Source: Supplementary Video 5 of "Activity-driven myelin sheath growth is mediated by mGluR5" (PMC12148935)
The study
The authors use drugs, mutants, calcium imaging and optogenetic stimulation in living zebrafish larvae to ask whether the glutamate receptor mGluR5 has a role in how oligodendrocytes myelinate axons.

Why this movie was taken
It belongs to a set comparing wild-type and grm5a−/− grm5b−/− larvae (both zebrafish mGluR5 genes mutated), each given the mGluR5 agonist CHPG or DMSO vehicle. This one is a double mutant given DMSO only. Myelinating oligodendrocytes express membrane-tethered GCaMP7s (mbp:memGCaMP7s), a calcium sensor that brightens when calcium rises. It is the raw-data version, without the event-detection overlay. The single panel appears in a fire-like colour scale (black/blue low, red/yellow high; not stated for this file). The dorsal spinal cord was imaged by Airyscan confocal, as stacks of ten planes at about 1 Hz; the file has 101 frames. Playback timing, scale and exact larval age are not given for this clip.

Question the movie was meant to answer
What does the calcium signal in myelin sheaths do over time in a vehicle-treated larva lacking functional mGluR5 genes?

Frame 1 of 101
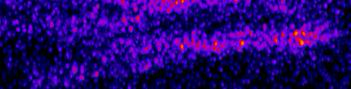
Oligodendrocytes in the dorsal spinal cord of this larva wrap neighbouring axons in myelin sheaths, and their membrane carries GCaMP7s, so the signal reports calcium just beneath the sheath membrane. In other zebrafish studies, sheaths show calcium transients lasting seconds or longer, some linked to axonal activity; brief ones have been associated with sheath growth and large, prolonged ones with retraction. One possible route is mGluR5, which normally couples through Gq and phospholipase C to IP3 and calcium release from the endoplasmic reticulum. This double mutant lacks functional copies of both mGluR5 genes and receives only vehicle, so any transient here must arise another way, such as through voltage-gated channels, other transmitter receptors or spontaneous store release. It is the baseline for asking whether CHPG needs mGluR5 to act.

At the start, the sheaths show weak to moderate reporter signal. One elongated, sheath-like band runs lengthwise through the field, with part of another at its edge, consistent with myelin following the axons. Small stronger spots dot the main band, but in so grainy a frame they could be noise. One frame also cannot separate raised calcium from more reporter or more membrane, so no sheath can yet be called active; a transient would have to rise and fall within a sheath.

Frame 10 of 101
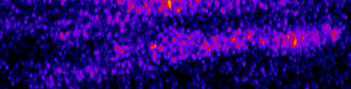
The myelin sheaths stay near their resting calcium level over this interval, roughly nine seconds if the file keeps the 1 Hz rate. No stretch of the main sheath brightens as a unit and then fades. Most of the small strong spots change place from one frame to the next, and they flicker in the weakly labelled tissue beside the sheath too. GCaMP7s releases calcium slowly enough that a real transient should usually outlast one frame, so these spots are probably photon noise, as suspected earlier.

Two stretches do stay stronger throughout: part of the main sheath toward its brighter end, and the neighbouring sheath at the edge of the field. A steady difference like this probably reflects more labelled membrane or reporter there, though slightly higher resting calcium is possible. A quiet spell this short is no evidence that losing mGluR5 silences sheaths, because spontaneous transients can be infrequent.

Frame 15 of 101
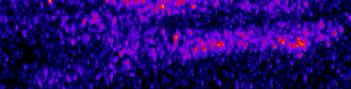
The sheaths remain near resting calcium for about five more seconds at the 1 Hz rate. In the main sheath, the stretch toward its brighter end strengthens, dims and strengthens again within single frames, too fast and irregular for the smooth rise and slow decay expected of GCaMP7s. The neighbouring sheath at the edge keeps its stronger patch throughout, which again fits a local difference in reporter or membrane better than a transient.

The middle of the main sheath carries a small cluster of stronger spots in the last two frames. A confined microdomain of raised calcium is possible, but similar clusters appeared nearby a few frames earlier, so it does not yet stand out from noise. It would need to persist or spread along the sheath to count. A steady baseline probably means that pumps and exchangers are balancing calcium entry and release, and that does not depend on showing any mGluR5 effect.

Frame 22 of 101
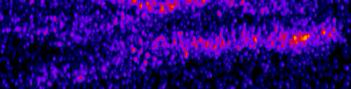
Most of the main sheath stays at resting calcium over about seven more seconds at the 1 Hz rate, but its brighter end edges up in the last two or three, to a little over a tenth above its opening level, together with the tip beyond it. That is close to the usual flicker, so it could still be noise; if calcium is starting to climb there, the gain should persist. The middle stretch returns as a stronger patch in several frames, clearest about two seconds in and again a second before the end, then weakens. Its return to the same place suggests a real local difference, such as extra labelled membrane, without a smooth rise that would mark a transient.

The neighbouring sheath only flickers. Beyond the main sheath's dimmer end, a faint band sloping away from it is visible in more than one frame, so it is probably a dim process that was already there, not a calcium rise.

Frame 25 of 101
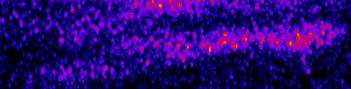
The main sheath's brighter end and the tip beyond it hold their small gain over about three more seconds at the 1 Hz rate, at roughly 15-20% above their opening level. The stretch next to them, toward the middle, has edged up as well, while the middle and dimmer end remain close to rest. A gain that persists for several seconds at one end is what GCaMP7s would show if calcium were slowly rising there, though it is still small beside the flicker. The neighbouring sheath shows no matching gain, which argues against a general brightness change.

The middle stretch strengthens, weakens and strengthens again with its strong spots in different places, so that part still looks like photon noise over somewhat more labelled membrane. Beyond the dimmer end, the faint patchy band is present in every frame while its spots shift, as expected of a thinner or deeper sheath, or the main sheath's continuation leaving focus.

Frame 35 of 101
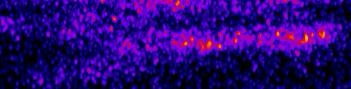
Calcium is probably now rising slowly along the main sheath. Over about ten seconds at the 1 Hz rate, the tip at its brighter end reaches about a third above its opening level, the stretches next to it about a fifth, and the middle and dimmer end a little over a tenth. The gain is largest where it first appeared and smaller with distance, so the signal seems to be recruiting the sheath from its brighter end. Slow spread of calcium, or release that starts at one end and follows elsewhere, could both produce this. The neighbouring sheath stays flat, and the main sheath keeps its position, so a focus or brightness change is less likely.

Single spots, such as the one recurring in the middle stretch and the one-frame flash at the brighter end about three seconds before the close, remain noise over this slow rise. Without functional mGluR5, the calcium must come by another route, which the frames do not identify. The faint band beyond the dimmer end persists unchanged.

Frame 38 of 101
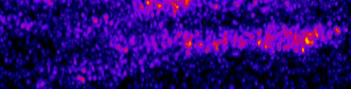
The main sheath pauses at its mildly raised level over about three more seconds at the 1 Hz rate. All stretches remain roughly a tenth to a fifth above where they began, with no further clear climb and no return to rest. A plateau like this means that calcium entry or release is for now balanced by pumps and exchangers at a slightly higher level than at the start.

In the middle, two neighbouring sites trade prominence from second to second. That is noise over a stretch rich in labelled membrane, and it says nothing about the slow rise. In the last frame the brighter end looks more evenly raised, and the neighbouring sheath recovers from a one-frame dip; one frame cannot make either an event. The neighbouring sheath as a whole stays at its opening level, so the change is still specific to the main sheath.

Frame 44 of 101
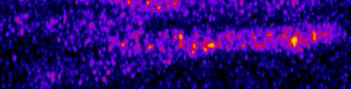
The slow calcium rise now involves the main sheath's dimmer end. Over about six seconds at the 1 Hz rate, that end climbs to more than a quarter above its opening level and the middle to about a fifth, while the brighter end stays at a similar gain and its tip eases a little. The rise that began at the brighter end therefore now covers the sheath's length. It took some twenty seconds to do so, far slower than an electrical event along the axon, so spread within the sheath by diffusion and local release is more plausible than a passive copy of axonal firing.

The spots inside the sheath still rearrange each second, including the compact core at the brighter end; only the average over each stretch shows the trend. The neighbouring sheath remains flat, giving no sign of a shared drive. The faint band beyond the dimmer end again slopes in to meet the main sheath's lower edge and does not brighten, so it is probably a separate, weakly labelled process.

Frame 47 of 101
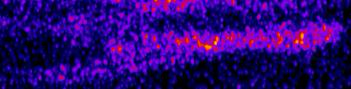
The main sheath continues to brighten over about three seconds at the 1 Hz rate. The middle and dimmer end reach about a third above their opening levels, and its dimmer terminus begins to stand out from the tissue beyond. Because the whole width of the sheath gains, and not just one spot, a rise in calcium under the sheath membrane explains this better than noise over a membrane-rich patch. The individual bright sites, including the one on the middle's lower edge and a cluster toward the dimmer end in a single frame, still come and go with the noise.

The brighter end gains less than the rest, and its core breaks up into scattered spots, so the strongest rise is moving from where it began toward the middle. The neighbouring sheath stays steady. The faint band converging below the main sheath can be traced almost up to it, yet does not share the gain, which supports its being a different process.

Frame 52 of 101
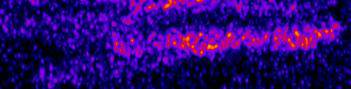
The main sheath keeps climbing slowly, and its middle and dimmer end now lead. Over about five seconds at the 1 Hz rate, both reach 40-45% above their opening levels, the rest of the sheath 25-33%. The dimmer terminus, barely distinguishable at first, now has a defined edge against the dark tissue next to it, because the sheath behind it has brightened while that tissue has not. This sustained, sheath-wide gain is a calcium rise in progress, though a slow one: it has built over about thirty seconds, so entry or release probably only slightly exceeds removal by pumps and exchangers.

The middle fluctuates from second to second around this trend, and the brighter end regathers signal in roughly its old place. The neighbouring sheath keeps its level, so the rise stays within one sheath. The faint converging band is harder to trace at the end, as expected near the noise floor, and its loss is not evidence of retraction.

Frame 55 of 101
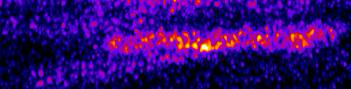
The main sheath's slow calcium rise breaks into a fast one. Within about one second at the 1 Hz rate, its dimmer half steps up by roughly half, to about twice its opening level; the middle climbs over two frames to nearly twice, and the brighter end follows in the last frame. The dimmer half steps up together, so at this frame rate no direction can be read within it. Such a sudden, sheath-confined step on top of a gradual climb suggests a threshold being crossed, such as calcium-induced release from the endoplasmic reticulum or opening of voltage-gated channels; which one is a guess.

The neighbouring sheath fluctuates up and then down with no lasting change, and the dark tissue around stays dark. A focus shift could hardly raise one sheath this much and leave the others. The larva lacks functional mGluR5 and received no agonist, so a myelin sheath can generate this transient without that receptor.

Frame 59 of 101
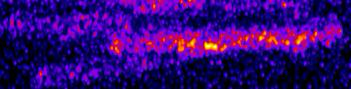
The main sheath reaches the peak of its calcium transient and stays high. Over about four seconds at the 1 Hz rate, the middle and dimmer end stand at about twice their opening levels, easing only slightly, while the brighter end and its tip reach about half above theirs. The step reached the tip a second or two after the dimmer half, so this fast phase may have run opposite to the earlier slow one, although a lag that short is at the limit of the frame rate. The slow fade is what a large calcium load being cleared by pumps and exchangers would look like; the sensor's own decay is faster than this.

The neighbouring sheath stays at its usual level. In the last two or three frames, however, the faint band lying above the main sheath's dimmer end begins to brighten, by about a third in its outer part. If that lasts, a second process is starting its own rise a few seconds after the main sheath's step.

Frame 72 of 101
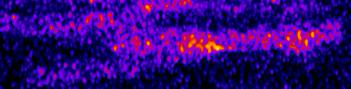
The main sheath's calcium falls slowly from its peak, and the band above its dimmer end rises. Over about 13 seconds at the 1 Hz rate, the dimmer end and middle ease to about 60% above their opening levels, and the brighter end, after holding its peak for the first few seconds, to about a quarter. So long a decay means either slow clearance or continued entry and release that nearly match it. Bright spots in the middle keep rearranging; the stretch's average, not any one site, carries the signal.

The upper band gains about half over its opening level, along its visible length, and climbs steadily while the main sheath declines. Opposite trends in two structures side by side cannot come from one focus shift or a change in illumination, so the band probably has its own calcium rise. It may belong to another sheath, or to a process of the same oligodendrocyte responding later. The neighbouring sheath and the lower faint band do not follow.

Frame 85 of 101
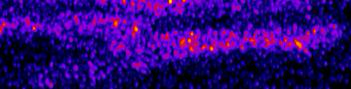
The main sheath's transient is ending, first at its brighter end. Over about 13 seconds at the 1 Hz rate, that end and its tip come back to within a few percent of their opening levels, while the middle and dimmer end fall from about 60% above to about a quarter above. The middle dips fairly quickly in the last three seconds, but it continues a decline already under way. Calcium is being cleared soonest from the end where the slow rise first appeared, so clearance or continuing release must differ along the sheath.

The band above the dimmer end keeps rising meanwhile, to about twice its opening level in its outer part and 60% above in the part nearer the main sheath. Its climb is gradual, over nearly thirty seconds, without the sudden step of the main sheath. The neighbouring sheath keeps its signal, so neither event has recruited it. The lower band shows one brief cluster, gone two seconds later and not convincing activity.

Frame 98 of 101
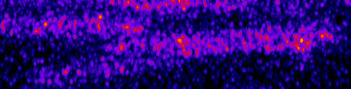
The main sheath's middle shows a small rebound before its transient finishes. Its signal rises again about two seconds in at the 1 Hz rate, holds for roughly three more, then eases until it is only about a tenth above its opening level. The dimmer end flickers up once in the same period and falls to about a fifth above. This is small beside the earlier sheath-wide peak; it may be a weak second release as the stores refill, or noise on a decaying signal. The brighter end is already back at rest and does not take part.

The band above the dimmer end reaches its peak early in this interval, about twice its opening level in its outer part, and then begins to ease, though it stays well raised. It has peaked some thirty seconds after the main sheath, so the two rises are separate in time as well as place. The neighbouring sheath shows only a brief flicker, and spots in the faint lower band change place as noise would.

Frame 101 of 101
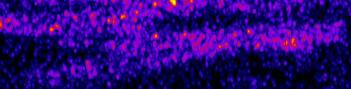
The main sheath ends the recording close to resting calcium: over these last three seconds, at the 1 Hz rate, its middle and brighter end are at or slightly below their opening levels and only the dimmer end remains perhaps a tenth above. The site in the middle breaks up into scattered moderate spots. A return to the starting level shows that the earlier brightening was a reversible signal and not added membrane or reporter.

The band above the dimmer end is still about 40-90% above where it began, so its own rise has not finished and its length cannot be measured. Where it joins, toward the neighbouring sheath or the main one, remains unresolved. The neighbouring sheath's strongest spot appears only in the final frame and cannot be interpreted.

Over about 100 seconds, this vehicle-treated mutant thus shows one slow, sheath-wide transient and a second rise beside it. Myelin calcium activity can occur without functional mGluR5; whether it is rarer or smaller than in wild type needs many sheaths and larvae.

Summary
Oligodendrocytes in the dorsal spinal cord wrap axons in myelin sheaths, and membrane-tethered GCaMP7s reports calcium beneath the sheath membrane. Entry channels and internal stores raise that calcium; pumps and exchangers lower it. This larva lacks functional mGluR5 and received only vehicle, so any rise must use another route.

Times assume 1 Hz. For about 20 s the sheaths stayed at rest under heavy noise. The main sheath then brightened slowly, first at its brighter end and tip and by about 45 s along its whole length. At about 53 s its dimmer half stepped up within a second, and by 55–60 s the middle and dimmer end stood at about twice their opening level and the brighter end at about one and a half times. The signal decayed over some 30–40 s, soonest at the brighter end, and was back near rest by the end. A band above the dimmer end began its own rise at about 55 s, reached up to twice its opening level near 87 s and was still raised at the end. The neighbouring sheath did not follow.

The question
This movie answers the question for these sheaths: without functional mGluR5 and with vehicle only, one sheath produced a slow calcium transient along its whole length, above half-height for about 30 s in its middle and dimmer end, and an adjacent band produced a second rise. Frames 1 and 15 show rest; frames 44 and 52 the slow climb; frames 55–59 the peak; frames 72–85 the decay; frame 101 the return. The authors' event-detection version of this recording outlines the main sheath from about 20 to 90 s, but does not mark the band. Neighbouring signal, background and sheath position stayed steady, so focus or illumination is an unlikely cause. mGluR5 is therefore not needed for every sheath transient. One field cannot show whether its loss makes transients rarer or smaller, or whether CHPG needs it; that requires wild-type and CHPG-treated recordings from many sheaths and larvae.

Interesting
1. The main sheath's rise had two phases: a slow one that took about 20 s to spread from the brighter end, and a fast step in the dimmer half that the brighter end joined a second or two later. A slow load that triggers store release or opens voltage-gated channels could explain this. In cultured rat oligodendrocytes, spontaneous transients depend on store-operated entry and store release [PMC7438061]; in mouse brainstem, AMPA receptors and voltage-gated channels contribute [PMC6771819]. I am confident of the two phases and unsure of the cause and of the fast phase's direction. Faster imaging, with store release or voltage-gated channels blocked, would test it.

2. The band's rise began within seconds of the main sheath's step but peaked some 30 s later. The two may share a trigger or a cell, or coincide by chance. I am fairly confident that the band's rise is real, because it climbed while the main sheath fell. Sparse labelling would show whether they belong to one oligodendrocyte.

3. The neighbouring sheath stayed flat while the main one doubled, so calcium can be controlled sheath by sheath. Different axons could drive this, or it could be intrinsic to each sheath; simultaneous axonal calcium imaging would separate them. Large, prolonged transients have been linked to sheath retraction in other zebrafish work, but no retraction is visible here, and 100 s is too short to judge.

